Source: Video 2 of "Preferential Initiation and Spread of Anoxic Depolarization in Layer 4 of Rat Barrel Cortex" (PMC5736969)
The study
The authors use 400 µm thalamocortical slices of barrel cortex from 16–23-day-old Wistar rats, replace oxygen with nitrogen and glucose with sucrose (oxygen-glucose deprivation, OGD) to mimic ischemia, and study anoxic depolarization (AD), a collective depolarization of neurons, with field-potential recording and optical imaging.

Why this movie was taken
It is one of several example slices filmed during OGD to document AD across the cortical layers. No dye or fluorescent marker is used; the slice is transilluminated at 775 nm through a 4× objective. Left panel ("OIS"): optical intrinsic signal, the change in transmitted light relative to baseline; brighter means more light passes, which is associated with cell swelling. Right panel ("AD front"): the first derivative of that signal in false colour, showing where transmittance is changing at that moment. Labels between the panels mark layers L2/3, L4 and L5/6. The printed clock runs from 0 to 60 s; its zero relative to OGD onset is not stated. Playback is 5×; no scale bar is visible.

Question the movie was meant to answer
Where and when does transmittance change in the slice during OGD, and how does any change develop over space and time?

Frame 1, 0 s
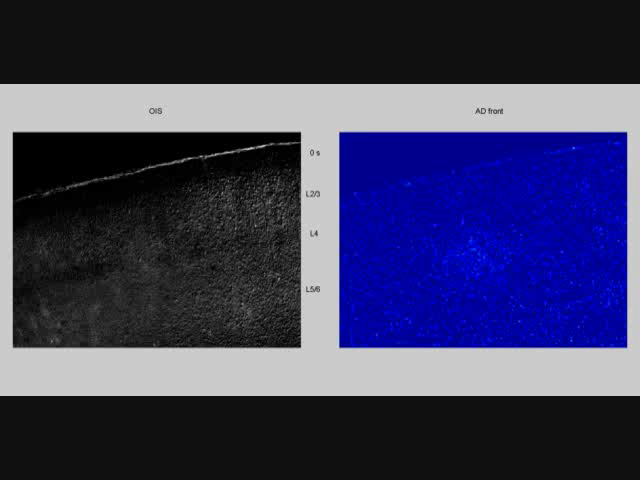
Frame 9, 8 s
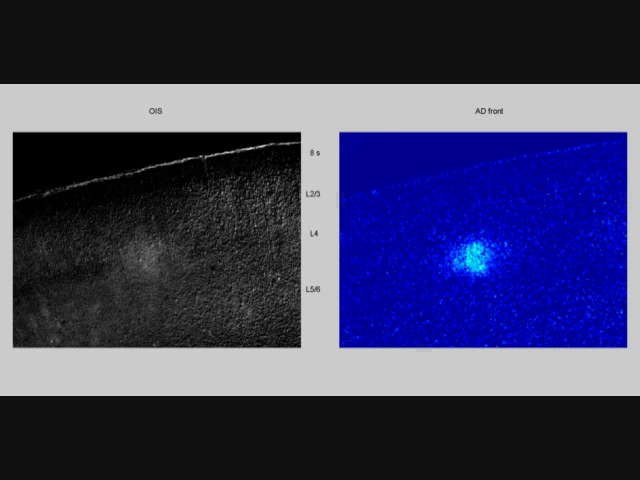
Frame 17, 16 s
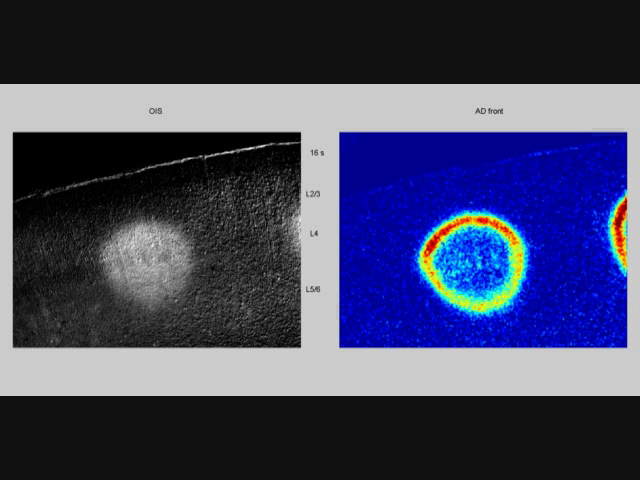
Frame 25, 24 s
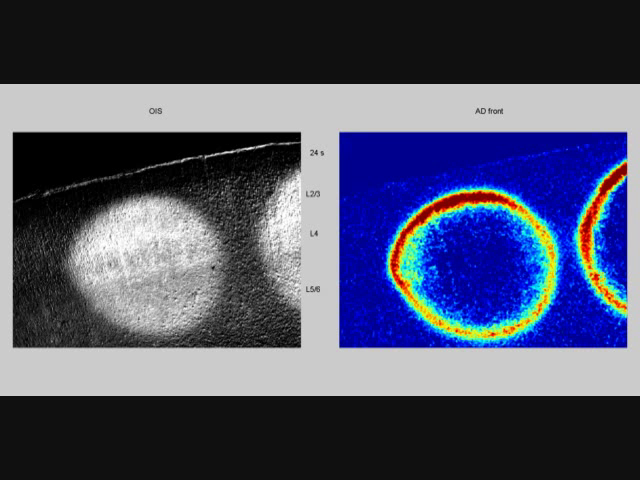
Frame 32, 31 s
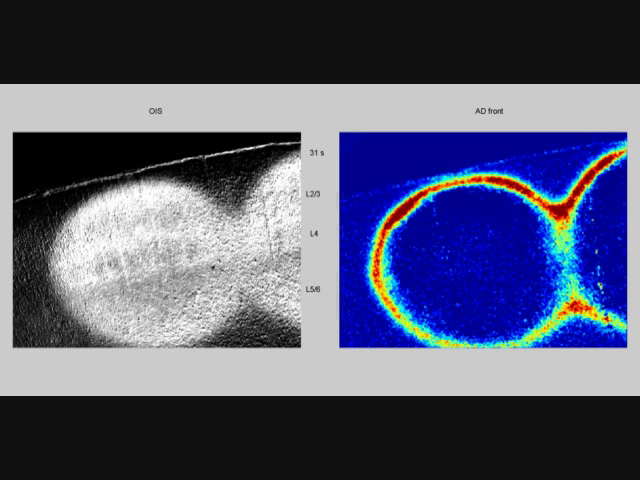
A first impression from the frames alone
The ring is pointed along L4, suggesting a preferred lane for the wave. Seen: the early ring is not round. Its free flank narrows to a vertex with nearly straight sides, and measured from the sloping pia this vertex lies near L4. The opposite flank stays rounded, and the ring is rounder by about 30 s. Even before ignition the weak patch looks wider along the layer than across it. Inference: L4 tissue is closer to threshold, so the front leads there and drags the neighbouring layers behind. The one-sided shape also implies lateral variation within L4. The notes compare speeds by direction but do not describe this vertex.

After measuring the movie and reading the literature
The pointed early wavefront follows layer 4
In a rat brain slice deprived of oxygen and sugar, the spreading wave of cell failure is briefly pointed on one side along cortical layer 4, a preference the paper already reports and plots, though this slice shows it only weakly.

When cortex loses oxygen and glucose, neurons depolarize together and the failure spreads as a wave. Here it starts at one spot and grows as a ring. The first reader saw a point on the free flank at layer 4 (L4) and proposed a preferred lane.

What did not hold comes first. The decisive test grows an observed front at one uniform speed and asks whether the real tip gets ahead. With OIS half-rise times, the left tip here gains only 3, 0 and 2 px. A derivative threshold gives 2-5 px at depths 70-90 px. Downward spread is at least as fast (about 5.8 px/s) as spread along L4 (5.0-5.2); only spread toward the pia is clearly slow (3.6). The right flank shows no L4 lead. Neighbouring-layer drag and tissue threshold are untested.

The shape itself is real, in one flank of one ring. It protrudes 10-13% of the radius in frames 13-23. From frame 15 the tip stays about 78-88 px below pia, inside the L4 band of the paper (about 75-97 px there, my conversion). It fades: the opening angle goes from about 102° to 155° between frames 15 and 33. The faint pre-ignition patch is wider along L4 than across it, 40 by 28 px, but nearly symmetric, so it does not explain one-sidedness.

Across movies the point is common and the gain less so. Fronts pointed near L4 are clear in 4 of 5 other movies, with Video 5 ambiguous. Clear gain over a uniform front appears in 4 of 10 fronts, in Videos 1, 3 and 7; it is weak, mixed or absent in the other six, including both flanks here.

The best reading is that L4 is recruited first and the wave is layer-biased. Here the point may be largely inherited from an early elongated seed, perhaps a neighbouring barrel, rather than made by a fast lane. That is inference. TTC staining is highest in L4 in other slices, which fits but is not a test of cause.

The paper already reports this. Its title names preferential spread in L4, its Results describe a 'bird head', and Fig 3B plots this slice with L4 outlines and the pointed left flank; Fig 2 shows earliest onset in L4 (n=7). What is left is a one-sided, fading detail in one slice, and the paper's equal mean medial and lateral speeds speak against a systematic asymmetry. Low added interest.

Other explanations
1. Inherited seed shape: a neighbouring barrel or primed L4 strip is recruited early and a near-uniform front grows from it. For: left bulge in frames 9-13; derivative peaks nearly simultaneous at 20-40 px left (14.3, 14.3, 14.5 s); rounding later; OIS tip gain only 0-3 px. Against: derivative test leaves 2-6 px excess. This is now as good as a fast lane here: about 50% that it contributes most. It still depends on L4 being recruited early, so it overlaps the main explanation.
2. Slow spread toward pia. For: 3.6 px/s up versus 5.8 down; fronts fall behind on the pial side in a check. Against: alone it flattens the top and makes no point. Likely co-factor.
3. Second wave on the right. Against: the point precedes contact by over 10 frames. Under 5%.
4. Display or noise artefact. Against: both panels, synthetic circle 0-1 px, other slices. Under 3% for the shape; the size of the speed excess, however, does depend on the measure.
5. Slice damage, thickness or perfusion making one flank different. Not testable; possible for the one-sidedness.

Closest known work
PMC5736969 (source; opened in full): same slice, same shape in Fig 3B, same L4 explanation. Left as new: only the description of a one-sided, fading point in one slice. PMC6305551 (opened, passages): same preparation, swelling; no front shape found in the passages. PMC10034194 (opened, passages): neonatal rat slices; no L4 lane analysis found in the passages. PMC7643106 (opened, passages): L4 neuron survival; no front shape found. PMC7393358 (not opened, abstract only): uneven spread of cortical depolarization by optical flow, not layers in slices. Superficial-layer preference in earlier slice work (Basarsky 1998, Joshi and Andrew 2001, Kaufmann 2017) is known only as cited by the source.

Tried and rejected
First pia fit poor (residual 9.9 px), redone (1.2 px). Circle fits from frame 25 are contaminated by the second wave and unused. Local gradient speeds near ignition were noisy. A left-skewed pre-ignition patch as cause was rejected: nearly symmetric. Second-wave effect rejected on timing. The earlier statement that upper L4 clearly gains on the left was narrowed after the OIS test. The opening-angle tool returned nothing for much of the right flank and is unrotated. A check is in image rows, not layer depth, so a sloping layer is blurred across rows. Five literature searches, plus one on a named paper, gave nothing closer than the source.

